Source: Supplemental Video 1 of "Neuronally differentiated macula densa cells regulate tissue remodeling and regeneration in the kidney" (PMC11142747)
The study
The authors image the kidney cortex of living, anaesthetised mice by multiphoton microscopy through an abdominal window, returning to the same tissue over days, and ask how the macula densa, a small group of salt-sensing tubule cells at the entrance of each glomerulus (the kidney filter), relates to tissue remodelling.

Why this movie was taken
It tracks two genetically labelled cell lineages in mice given a low-salt diet plus the ACE inhibitor enalapril. Top row: Ng2-tdTomato, mesenchymal lineage cells in red. Bottom row: Cdh5-Confetti, endothelial lineage cells in several colours (CFP/blue, YFP, RFP and others); a shared colour can indicate a shared origin. Columns: the same tissue area at baseline, day 7 and day 14. Greyscale: plasma labelled with fluorescent albumin, according to the matching figure. Each panel plays as a z-stack, so successive frames are different depths, not times; the z-step is not given. Red arrows are the authors'. Scale bars are probably 50 µm, as in the matching figure.

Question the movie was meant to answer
Do the number and position of labelled cells in and around glomeruli differ between baseline, day 7 and day 14, and if so, how?

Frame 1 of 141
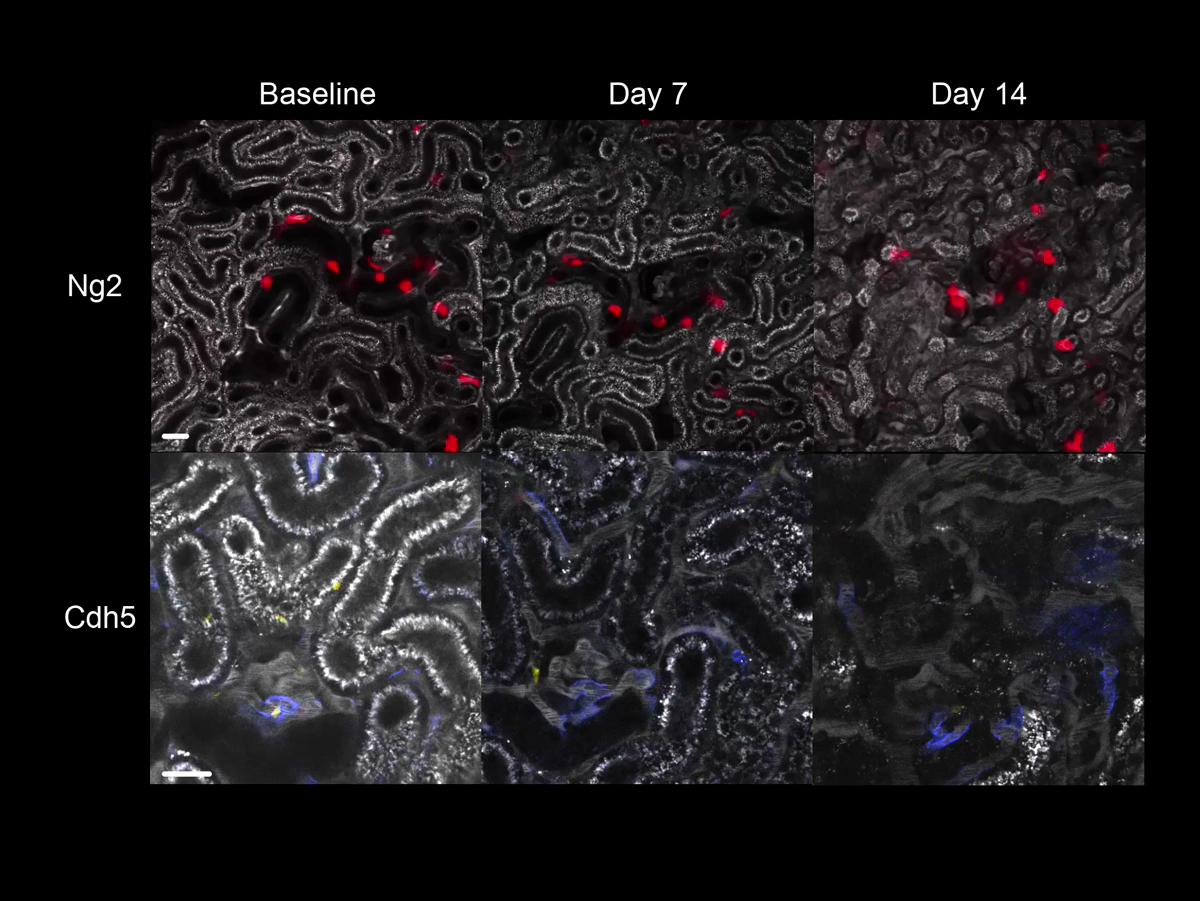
This is living kidney cortex, where each glomerulus filters plasma through a tuft of capillaries into a tubule. Endothelial cells line those capillaries, while mesenchymal cells (mesangial cells, pericytes, arteriolar smooth muscle and renin cells) support them and set their flow. At the glomerular entrance, macula densa cells sense tubular salt and are known to signal to arterioles and renin cells. Low salt plus enalapril strongly stimulates that pathway, since blocking angiotensin II formation also removes its brake on renin. The experiment asks whether either lineage then expands or moves toward glomeruli.

At this first depth, Ng2-lineage label is sparse and mostly in compact bodies. Much of their central arrangement recurs on all three days, so many are probably the same resident cells. Several lie against or within tubule walls, one occupying part of a granular epithelial ring, so not every labelled body is an interstitial mesenchymal cell. In the Cdh5 tissue, folded capillary loops at the top of a glomerular tuft already show on all three days, each with CFP-labelled endothelium along the same side; at baseline a YFP-labelled cell lies within that patch. On day 14, CFP also marks separate vessel segments beside the tuft, and streaks in the albumin-filled vessels indicate flowing blood cells. The bright granular tubule linings are probably proximal tubule. The surrounding tubules match poorly on day 14, so comparing cell numbers requires the deeper sections.

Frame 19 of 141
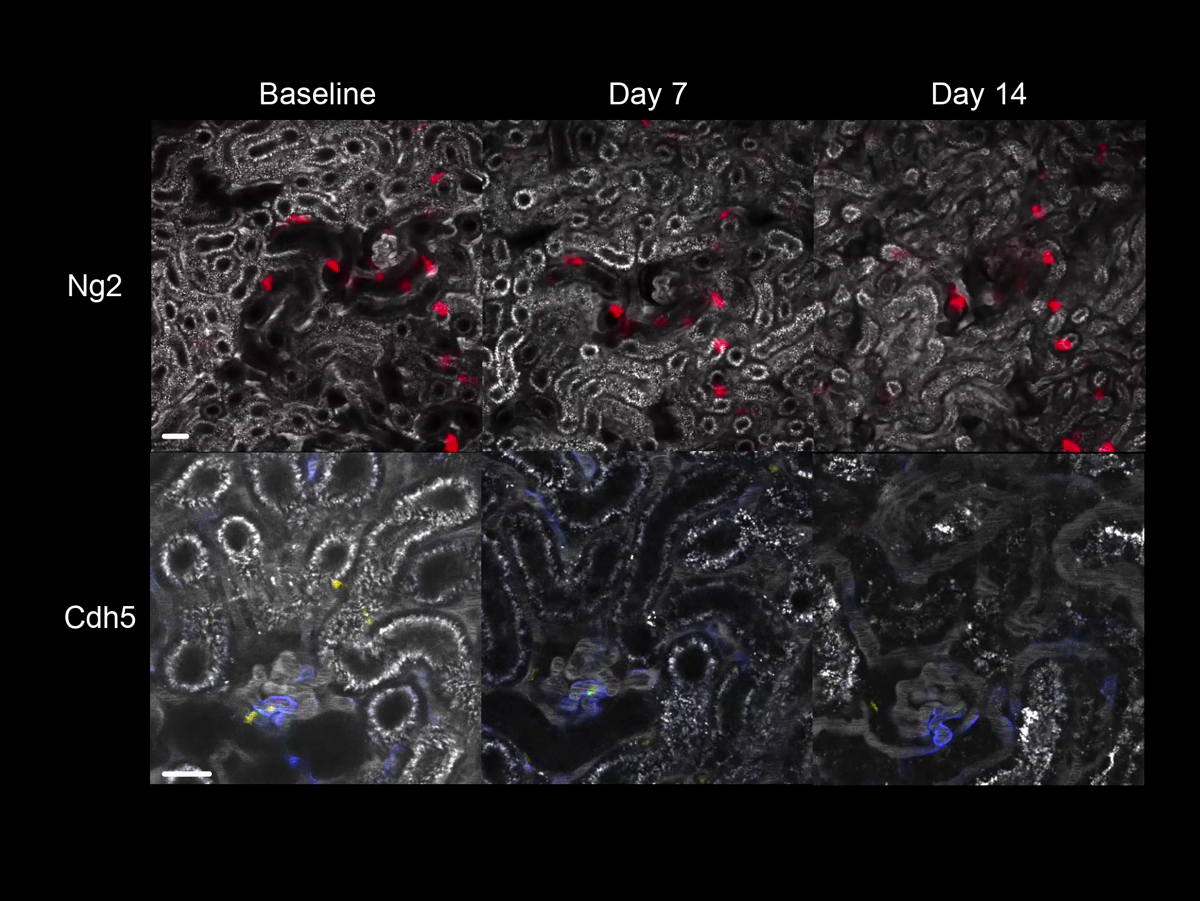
Deeper in the cortex, the Cdh5 sections now cut more fully through the glomerular tuft on all three days, with folded, albumin-filled capillary loops. This makes the comparison fairer than at the first depth, although the stacks do not advance in step: three new sections have appeared at baseline and day 7, four on day 14. CFP-labelled endothelial cells line loops on the same side of the tuft each time. They are therefore probably one resident patch, possibly a clone, that persisted through treatment. YFP signal lies beside or within that patch at baseline and day 7, while on day 14 a small YFP-positive structure sits outside the tuft. Several superficial CFP segments on day 14 fade with depth, so they were probably peritubular capillaries rather than extra glomerular cells.

In the Ng2 tissue, labelled cells cluster around the tuft at baseline. On days 7 and 14, labelled cells keep a similar arrangement, but the tuft is only emerging on day 7 and remains indistinct on day 14. Neither lineage yet shows clear expansion or recruitment; fading cells are leaving the section, not dying.

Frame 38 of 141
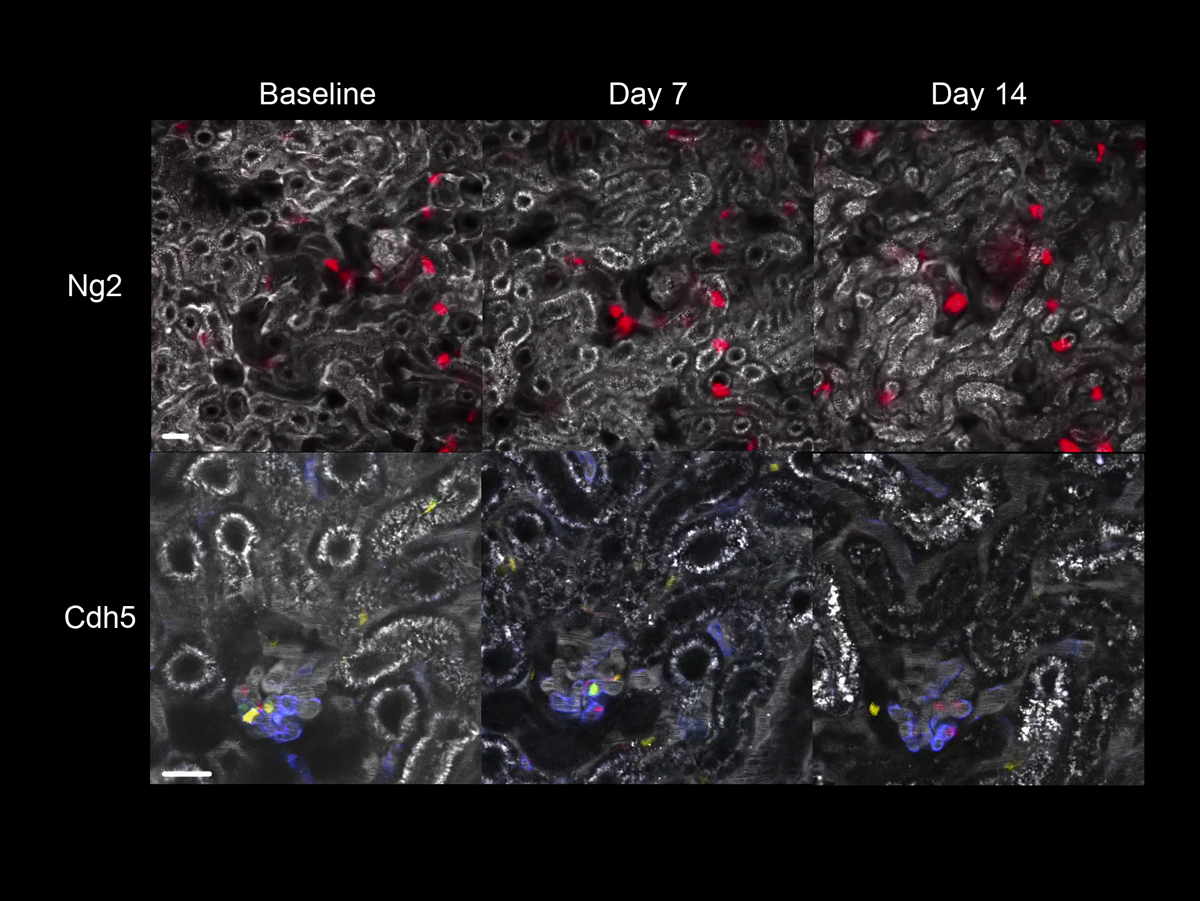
Halfway into the tuft, the clearest difference is in the Ng2 lineage. On day 14, diffuse tdTomato signal strengthens across the glomerulus, whereas at baseline and day 7 the albumin-filled tuft is mostly unlabelled and its positive cells lie outside it. Mesenchymal descendants may have entered the mesangium, the cell core that holds the capillary loops together, or labelled cells already there may have multiplied. The haze shows no separate cell bodies, so it could also be light from deeper cells. The large labelled bodies beside the tuft recur on all three days and are probably resident.

In the Cdh5 tuft, CFP-positive endothelium lines loops on the same side each day, and small RFP-positive patches now appear on all three days. Several endothelial founders therefore share this tuft. The area of CFP-lined loop is nearly the same at baseline, day 7 and day 14 (about 1,850, 1,960 and 2,050 µm², taking the scale bar as 50 µm), so the CFP patch gives no sign of clonal growth at this depth. YFP cells still show no consistent gain.

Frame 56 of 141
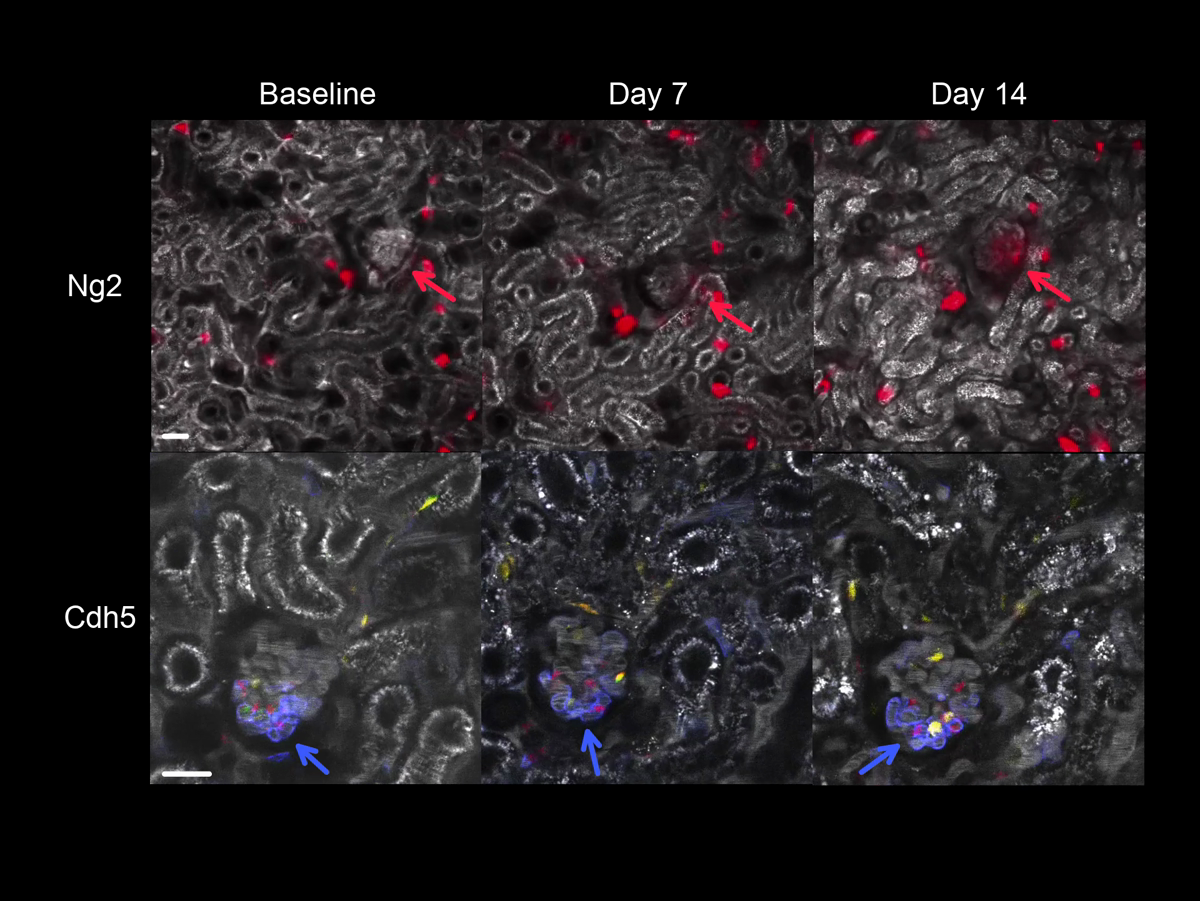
At this depth the Ng2 lineage makes a stronger case for mesenchymal cells reaching the glomerular interior. On day 14, tdTomato is concentrated on the arrowed side of the tuft and fades across it, whereas the baseline tuft is almost unlabelled and day 7 shows label mainly at its edge. That gradient would suit cells spreading into the mesangium from the vascular pole, where arterioles enter, though the pole is not identifiable here. Single cell bodies remain unresolved, and out-of-focus light could contribute. A neighbouring, probably glomerular structure carries faint label at baseline as well as day 14, so some labelled mesangium may predate treatment.

The Cdh5 arrows mark the CFP endothelial patch, which covers several adjoining loops on every day. Its area has grown with depth on all three days and remains similar, about 2,000 to 2,400 µm², so the patch is persisting rather than clearly expanding. YFP cells now appear in the day 14 tuft while baseline's bright ones fade; a comparable YFP area was present at baseline just above this depth, so section depth could explain that difference.

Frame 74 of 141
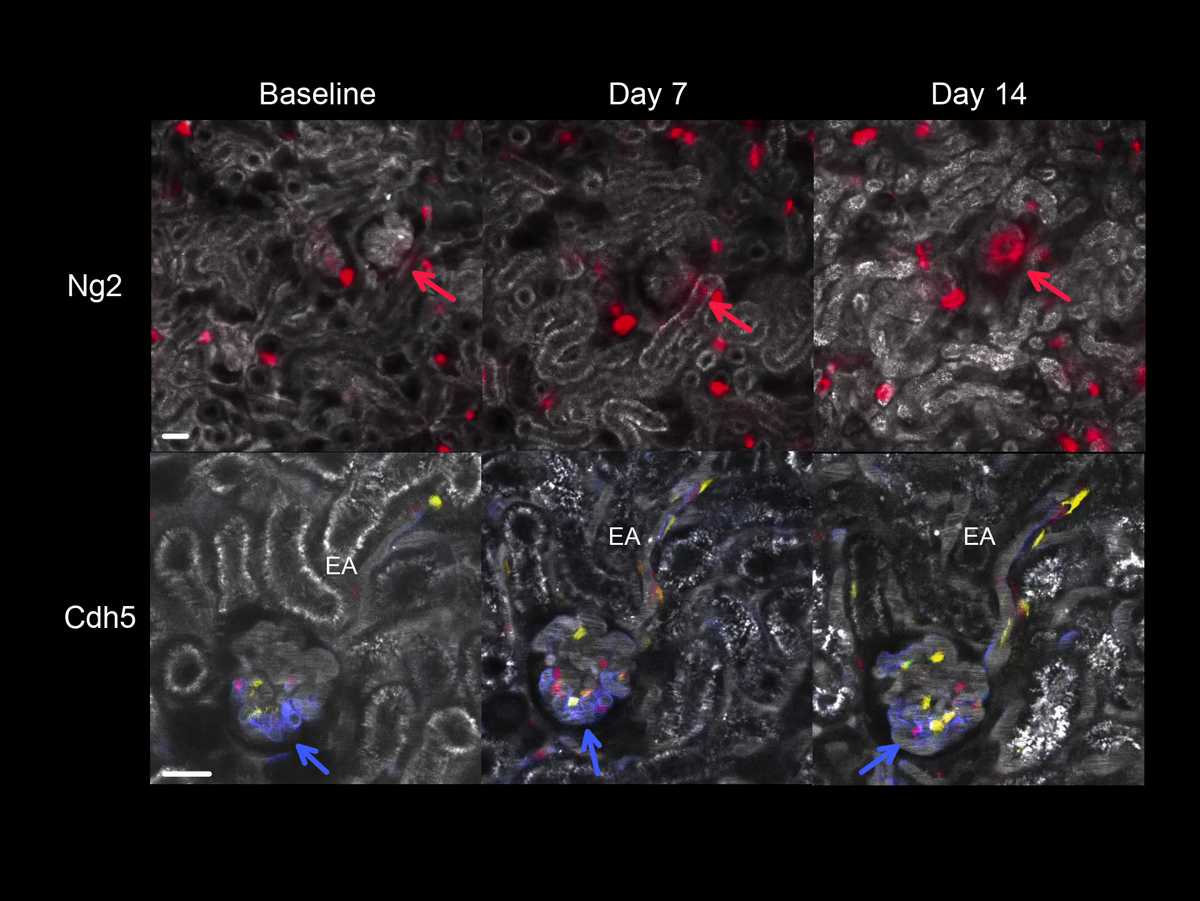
The efferent arteriole (EA), which drains blood from the tuft, now comes into view, and its endothelium carries mixed colours on every day. At baseline a YFP cell, a CFP stretch and small RFP patches are visible; on days 7 and 14 YFP, CFP and RFP cells line more of the vessel, and on day 14 they reach the tuft. Mixed colours mean several founders rather than one clone. Because another baseline YFP cell near the tuft end of this route has just left the section, part of the gain may be sampling.

Within the tuft, the CFP patch remains on the side away from this arteriole. YFP endothelium is most prominent on day 14, covering about 570 µm², against about 180 on day 7 and 95 at baseline. Baseline had reached about 280 µm² at shallower depth, so only day 14 exceeds it; day 7 instead has more RFP endothelium.

In the Ng2 tissue, the day 14 haze sharpens into a labelled ring around an unlabelled centre, weakening the out-of-focus explanation. Capillary loops still border the ring, placing it inside the tuft, and it seems too broad for one arteriole wall, so mesangial cells are probable. Label stays at the tuft edge on day 7, and the baseline interior remains almost unlabelled.

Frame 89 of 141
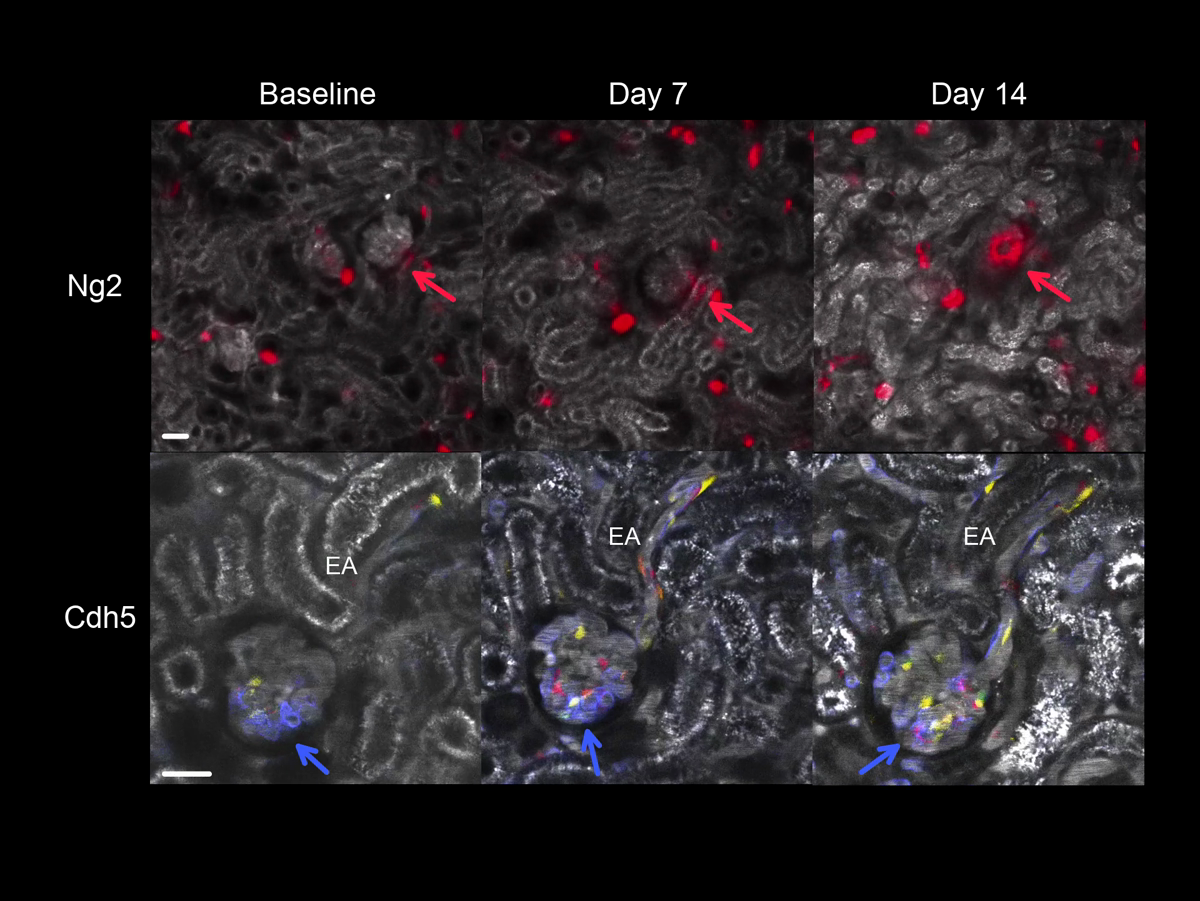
The efferent arteriole now opens into the tuft on day 14, with CFP- and YFP-positive endothelial cells lining its last stretch and an RFP/CFP patch close to the junction. Day 7 shows a similar mixed lining, whereas baseline has only a YFP cell and short CFP and RFP stretches farther out. The baseline vessel's last stretch is faint here, and it carried YFP and RFP cells in shallower sections, so this gain remains provisional. The CFP patch persists at baseline and day 7; on day 14 it breaks up on the arrowed side while CFP lines loops on the opposite flank, so CFP-lined area there changes little. CFP also lines some albumin-filled peritubular vessels on day 14, so any endothelial change may not be confined to the glomerulus.

In the Ng2 tissue, the day 14 ring sharpens around a lumen-like centre, while day 7 shows streaks along the tuft edge and baseline only faint ones. The centre is roughly 20 µm across and the labelled sheath nearly as thick, though glare from bright cells may widen it. In mice, six months of captopril thickened afferent arteriole walls only from about 5.5 to 10.6 µm [PMC8783690]. Arteriolar muscle and renin cells may therefore form the inner sheath at the vascular pole, but mesangial cells probably contribute too.

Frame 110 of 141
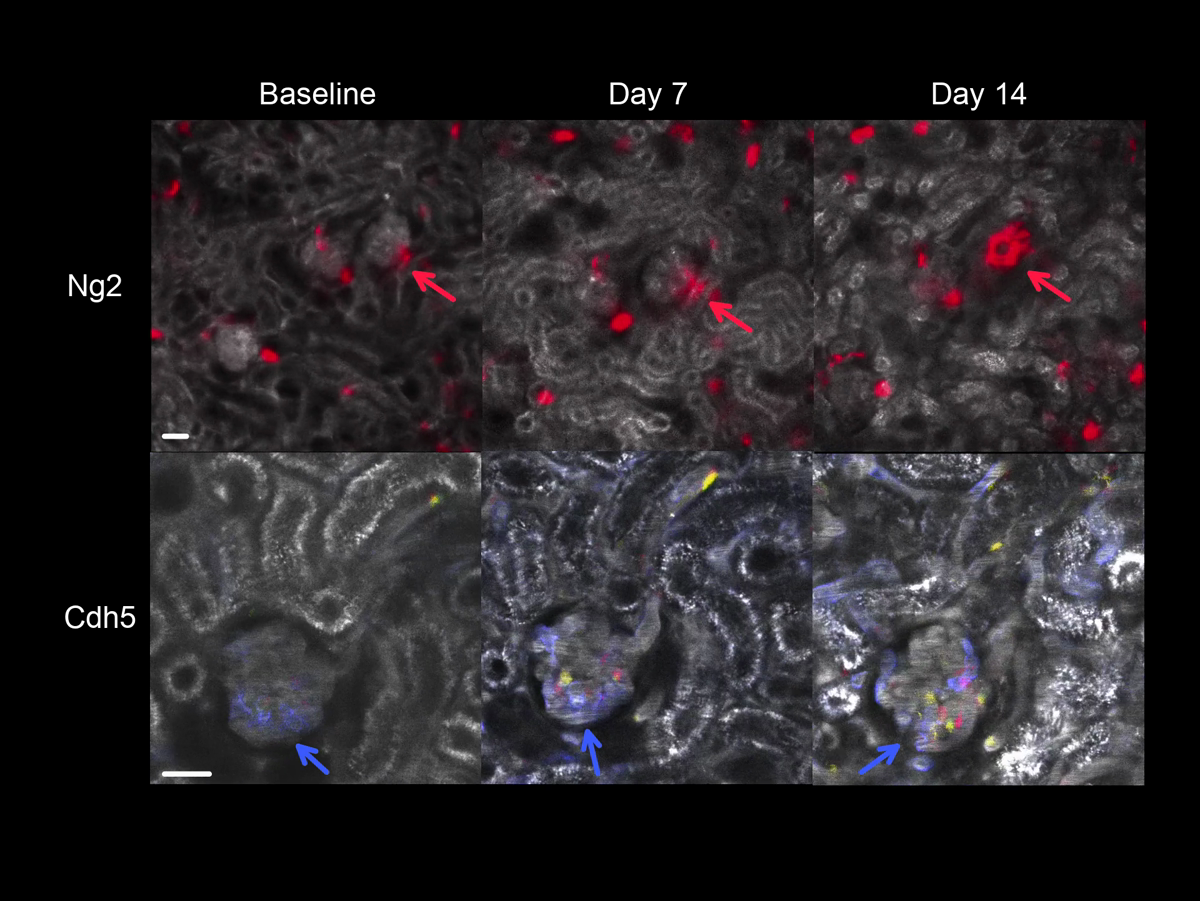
The Ng2 lineage now shows a graded difference in the same glomerular region. Baseline has a compact tdTomato patch at the arrowed tuft edge, day 7 has branched label reaching into the tuft, and on day 14 the broad ring grows lobed arms. The arms extend toward, and perhaps past, the tuft edge, and the day 14 tuft outline is no longer clear at this depth. They could be mesangial stalks between unlabelled capillary loops, or arteriolar-wall and renin-lineage cells at the vascular pole. The baseline patch suggests that labelled founders were already there, and the images cannot separate their division from migration.

The steps are partly a matter of depth. A labelled vessel-like stalk on the neighbouring tuft is sharpest around now at baseline and day 7, but was so near frame 74 on day 14, placing the day 14 stack about eight or nine sections deeper locally. Baseline and day 7 are well matched, so their difference is the safer one.

In the Cdh5 tissue, the day 7 and day 14 tufts keep CFP, YFP and RFP endothelium, with CFP on opposite sides on day 14, while baseline retains mainly a dimming CFP patch. This favours gain from several founders. The efferent arteriole's last stretch loses most of its label with depth on days 7 and 14, so its coloured lining was only partial.

